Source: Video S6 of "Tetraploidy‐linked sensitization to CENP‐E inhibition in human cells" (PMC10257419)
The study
The authors compare how human cells of different ploidy respond to anti-mitotic compounds, including inhibitors of CENP-E, a mitotic kinesin that transports chromosomes along spindle microtubules towards the metaphase plate.

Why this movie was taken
To test acute CENP-E inhibition in cells that had already completed chromosome alignment. Tetraploid HAP1 cells were given PCEI-HU (0.5 µM), a photo-switchable CENP-E inhibitor, with MG132 to block anaphase onset and SiR-DNA to stain the chromosomes (far-red fluorescence, shown in grey). Imaging began after 2 h in the dark. A magenta box at top right marks frames with PCEI-HU mostly in its non-inhibitory cis form (PSS 365 nm); a cyan box marks frames with it mostly in its inhibitory trans form (PSS 505 nm). The 505 nm light was given between frames 3 and 4, about 15 min after imaging began. Single panel, 25 frames, no printed clock; the movie plays at 900× real time, and the light timing suggests roughly 5 min per frame (inferred, not stated). Scale bar 10 µm.

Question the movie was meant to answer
What, if anything, happens to the arrangement of already aligned chromosomes after the inhibitor is switched to its inhibitory form?

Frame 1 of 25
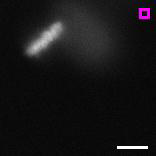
This tetraploid HAP1 cell is held in metaphase, with its chromosomes gathered at the spindle equator. SiR-DNA shows them as one compact plate seen edge-on, about 14 µm long and 4 µm thick, with no separate chromosomes visible toward either pole. The unlabelled spindle must run roughly perpendicular to the plate. The faint, diffuse DNA signal beside it is probably a neighbouring nucleus out of focus.

From other work, CENP-E is known to sit at kinetochores and walk toward microtubule plus ends, helping pole-proximal chromosomes reach the equator. Once sister kinetochores are bi-oriented, microtubule fibres pulling toward opposite poles, kinetochore regulation of microtubule growth and polar ejection forces on the arms hold them there. Whether CENP-E is still needed to maintain that balance is disputed (PMC5372006). The experiment probes it in a cell carrying about four times the haploid chromosome number, twice that of a diploid.

PCEI-HU is now mostly in its cis form, so CENP-E should be largely active, and the tight plate fits with successful congression. MG132 blocks the proteasome, so cyclin B and securin should persist and anaphase cannot disperse the plate. Chromosomes leaving it after the switch to trans would therefore suggest failed maintenance, although long metaphase arrest can itself loosen cohesion and scatter chromosomes (PMC3149067), making the timing important.

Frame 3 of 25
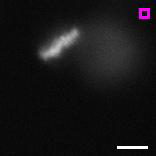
The cell keeps its chromosomes at the spindle equator through the last frame before the switch, so alignment is stable for roughly 10 min while CENP-E should be largely active. The plate keeps about the same length and no chromosome separates toward either pole. This is the baseline for whatever follows 505 nm light.

Within that stability the plate is not rigid. It tilts by several degrees, mostly by frame 2, and by frame 3 its outline is slightly wavy. The tilt could reflect the spindle turning inside the cell, as dynein at the cell cortex pulls on astral microtubules, or the whole rounded cell rolling; chromosomes alone cannot tell these apart. The waviness may come from bi-oriented chromosomes oscillating about the equator as their kinetochore fibres grow and shrink, although a small change in focus or viewing angle could look similar. The plate also shifts by about 5 µm, but the neighbouring nucleus moves in broadly the same direction, so much of this is probably drift or shared cell movement rather than chromosome transport.

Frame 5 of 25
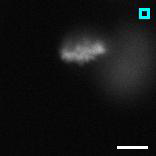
Within about 10 minutes of the switch that should inhibit CENP-E, the chromosomes still hold together at the equator, but their packing looks looser. The plate is compact in frame 4, with a more jagged outline. By frame 5 it is broader and dimmer: its length is still about 14 µm, but its middle has thickened to roughly 6 µm, with a small bulge on one face and a diffuse DNA haze on the other. No chromosome has clearly separated toward a pole.

If this is real loosening, some kinetochores may be making larger excursions because CENP-E no longer helps them stay coupled to growing microtubule plus ends. How the motor is blocked could matter: in other work, an inhibitor that locks CENP-E onto microtubules displaced already aligned chromosomes, whereas injected antibodies against CENP-E did not (PMC5372006). Which case trans PCEI-HU resembles is not shown here.

The spindle also turns by about 25° across the switch, more than the few degrees before it. A plate tipping out of focus would likewise look wider, dimmer and hazy on one side, so maintenance failure is not yet shown. Chromosomes detaching from the plate would decide it.

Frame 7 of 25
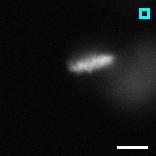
The chromosomes are still held together at the equator about 15–20 minutes after the switch, and the spindle has probably rocked out of the imaging plane and back. In frame 6 the DNA becomes a broad, dim, mottled patch, about 15 µm wide and at least 10 µm across. By frame 7 it is again a bright bar about 15 µm long and 4 µm thick. A metaphase plate is a disc, so tipping it toward the viewer would spread its DNA signal this way without moving any chromosome along the spindle.

Real scattering followed by collective return within about 5 minutes is less likely, especially with CENP-E inhibited. The broadening at frame 5, which I read as possible loosening, now looks more like the start of this tilt.

Existing bi-oriented attachments therefore seem sufficient to hold alignment so far. No chromosome is visible toward either pole, though one outside the focal plane could be missed.

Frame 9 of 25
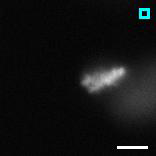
The cell still holds all its visible chromosomes at the equator about 25 minutes after the switch, but one end of the plate has opened out. In frame 8 the chromosomes form an even, compact bar about 14 µm long and 4 µm thick. This supports the earlier tilt reading, since chromosomes scattered by lost CENP-E activity would not be expected to regroup so neatly. By frame 9 the spindle has turned by roughly 10–15°, and the end of the plate away from the neighbouring nucleus is about 6 µm thick and ragged, while the other end stays near 4 µm.

A flat disc tipping as one piece should not widen at one end only, so some chromosomes there may be making larger excursions along their kinetochore fibres. A plate that is bent or twisted as it tips could give the same wedge, and the spindle is still rocking. No chromosome has detached, so bi-oriented attachments still appear to hold; whether this end closes again will help distinguish the two.

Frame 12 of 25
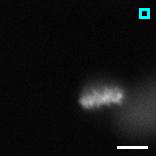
The cell still keeps its visible chromosomes at the equator about 40 minutes after the switch, and the open end noted at frame 9 has closed. In frame 10 that end is narrow while the opposite end is broader and dimmer. By frame 11 the whole plate is again a bright bar about 13–14 µm long and 4 µm thick. Lost attachments at one end would not be expected to swap ends and then regroup within about 10 minutes, so my suggestion of larger excursions there is weakened in favour of a bent or twisted plate tipping.

The spindle swings about 40° between frames 9 and 11, then some 25° back by frame 12. Uneven, shifting cortical dynein pull on astral microtubules could do this, and so could the rounded cell rolling back and forth; neither poles nor cortex are labelled. The thickening to about 5 µm and haze along one face in frame 12 come with that reversal, so they probably reflect another tip, though slight loosening remains possible. No chromosome has separated toward a pole, so neither progressive maintenance failure nor cohesion loss is evident.

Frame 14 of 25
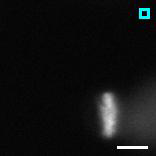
The cell keeps its visible chromosomes at the equator about 50 minutes after the switch, even as the spindle makes its largest swing so far. It turns about 25° by frame 13 and a further 60° or so by frame 14, leaving one spindle pole probably pointing toward the neighbouring nucleus. Uneven cortical dynein pull on astral microtubules or rolling of the whole cell could each produce this. Some turning preceded the 505 nm light, but only by 2–7° per step over two steps, so the movie cannot say whether CENP-E inhibition, the light or lengthening arrest made the swings larger.

In frame 13 the DNA spreads to about 6 µm thick or slightly more and looks mottled, then it returns to an even, bright bar about 14 µm long and 4–5 µm thick. That recovery supports a tipped plate and weakens the slight loosening I left open at frame 12. The chromosomes reorient together and none is left behind, so their kinetochore fibres probably still hold them firmly. A small bulge on one face stays continuous with the plate and is not a detached chromosome.

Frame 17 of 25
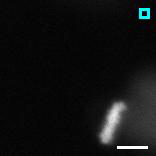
About 65 minutes after the switch, the cell still holds its chromosomes in a tight metaphase plate, now through its calmest edge-on stretch since the 505 nm light. The spindle turns less than 10° by frame 15, hardly at all by frame 16, then about 20° by frame 17, so whatever turns the spindle or the cell has eased for a while. With the plate edge-on throughout, this is the clearest test of alignment so far: it stays about 13–14 µm long and 4 µm thick, no thicker than before the switch, and the small bulge of frame 14 is gone by frame 15. The pole side away from the neighbouring nucleus is clear of DNA.

Existing kinetochore fibres therefore probably keep the chromosomes balanced without continued CENP-E motor activity, although this cell alone cannot show how completely the motor is blocked. In frame 17 the plate end closer to the neighbouring nucleus hooks slightly toward it. A few peripheral chromosomes may be displaced poleward, or the rim may be bending as the spindle turns; the hook remains joined to the plate.

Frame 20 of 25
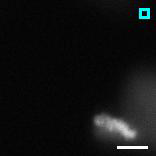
About 80 minutes after the switch, the cell still holds its visible chromosomes in one plate while the spindle makes another large, one-way swing. It turns roughly 10–15° by frame 18, then about 40° and 35° in the next two steps, around 90° in all, so the calmer spell has ended; whether the spindle is being pulled from the cortex or the whole cell is rolling still cannot be told. The hook of frame 17 is gone by frame 18, which favours a bending rim over chromosomes displaced poleward.

The plate stays narrow through frame 19 despite the fast turning, so rotation alone does not loosen it. In frame 20 it is bowed: the half farther from the neighbouring nucleus is dimmer and mottled, with DNA haze along one face, while the other half remains bright and about 4 µm thick. Twisting or tipping of that half fits the earlier reversible episodes, but local loosening cannot yet be excluded. No separate chromosome is visible toward a pole, so maintenance failure is still not shown.

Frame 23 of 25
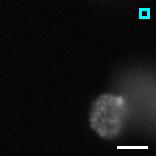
About 95 minutes after the switch, the spindle has probably turned on end, so the metaphase plate now lies nearly face-on. By frame 21 the chromosomes are back in a straight, even bar about 14 µm long and 4 µm thick, so the bowing and haze of frame 20 were reversible and most likely tipping. Within one step, frame 22 then shows a dim, mottled disc about 14 by 13 µm, and frame 23 an oval about 14 by 12 µm.

Its widest dimension matches the edge-on plate length, as expected for a turned disc; scattered chromosomes would have no reason to keep that diameter. Exit into an interphase nucleus would resemble this, but is unlikely within 5 minutes under MG132. The brighter rim spot beside the neighbouring nucleus is probably a curled edge or overlapping chromosomes.

This view cannot test alignment, because chromosomes nearer either pole would overlap the disc or lie out of focus. An edge-on return would settle it.

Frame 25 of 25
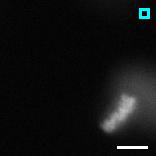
By the end of the movie, about 105 minutes after the switch, the cell still holds its visible chromosomes in one metaphase plate. The spindle swings back from its end-on position within one step, and frame 24 shows a bright, straight bar about 14 µm long and 3–4 µm thick. That edge-on return settles the question left at frame 23: the mottled disc was an intact plate seen face-on, neither scattered chromosomes nor a re-forming nucleus.

In frame 25 the plate is dimmer and stepped, with the end beside the neighbouring nucleus about 5 µm thick. Tipping or bending is likely, as in earlier reversible episodes, but slight loosening cannot be followed further.

Bi-oriented kinetochore fibres, perhaps with polar ejection forces, therefore probably maintain alignment without ongoing CENP-E transport, although CENP-E is known to help polar chromosomes reach the equator. This one cell cannot show how fully trans PCEI-HU blocked the motor, and chromosomes outside the focal plane could be missed.

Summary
Metaphase alignment is known to depend on bi-oriented kinetochore fibres, with opposing polar ejection forces on chromosome arms. CENP-E helps polar chromosomes reach the equator. This tetraploid HAP1 cell began with an aligned plate about 14 µm long and 4 µm thick, held in metaphase by MG132. The plate stayed compact for about 10 min while PCEI-HU was mostly cis (frames 1–3; all times inferred from about 5 min per frame).

After the switch to trans at about 15 min, the plate widened or blurred repeatedly (frames 5–6, 9, 12–13, 20), but returned each time to a bar 13–14 µm long and about 4 µm thick, no thicker than before the switch. These changes accompanied large rotations, so they were most likely a disc tipping or bending. At about 105–110 min (frames 22–23) the plate lay nearly face-on, then returned edge-on (frame 24). No chromosome visibly left it before the movie ended at about 120 min, and no anaphase occurred.

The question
The aligned chromosomes stayed aligned for about 105 min after PCEI-HU was switched to its inhibitory form; the plate tilted and turned, but did not break up. The edge-on views in frames 7, 8, 11, 15–16, 19, 21 and 24 show this best, compared with frames 1–3. Ongoing CENP-E motor activity therefore appears dispensable for maintaining alignment here.

The companion movie, Video S5, supports this. There a tetraploid cell received the same switch before finishing alignment, and DNA stayed beside both poles to the end, so trans PCEI-HU does block congression and stranded chromosomes are easy to see. Its off-plate DNA reached 34–96% of plate brightness, against at most 28%, including the neighbour's glow, in the edge-on views here.

The movie answers the question partly: clearly for gross alignment of visible chromosomes, but in one cell, whose own degree of CENP-E block is not reported. Displaced chromosomes outside the focal plane could be missed, and frame 25 leaves slight late loosening open.

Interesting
1. The plate rotates repeatedly, including about 90° over frames 18–20, and turns face-on. It turned only 2–7° per step before the switch, then typically about 14° and up to 58°; the Video S5 plate typically turned about 6°. Cortical dynein may turn the spindle, or the rounded cell may roll: the plate shifts by roughly 10 µm relative to its neighbour. In arrested HeLa cells, full spindle rotation followed chromosome scattering (PMC3149067), but here the plate stays whole. Rotation is near certain, its cause unknown. Imaging spindle poles and a cortical marker in 3D, with a cis-only control and with dynein inhibition, would separate them.

2. Other work disagrees on maintenance: a CENP-E inhibitor that locks the motor onto microtubules displaced aligned chromosomes, whereas antibody injection in metaphase did not (PMC5372006). The stable plate may mean that trans PCEI-HU does not lock the motor this way, or that kinetochore fibres here resist it. My confidence is low. Comparing inhibitors of both kinds on aligned plates, while measuring kinetochore CENP-E, would test it.

3. The plate sometimes widens or hooks at one end, then recovers (frames 9, 17, 20). Peripheral chromosomes may be held more loosely, or the disc may flex. Bending is moderately likely; following labelled kinetochores and poles in 3D would decide.

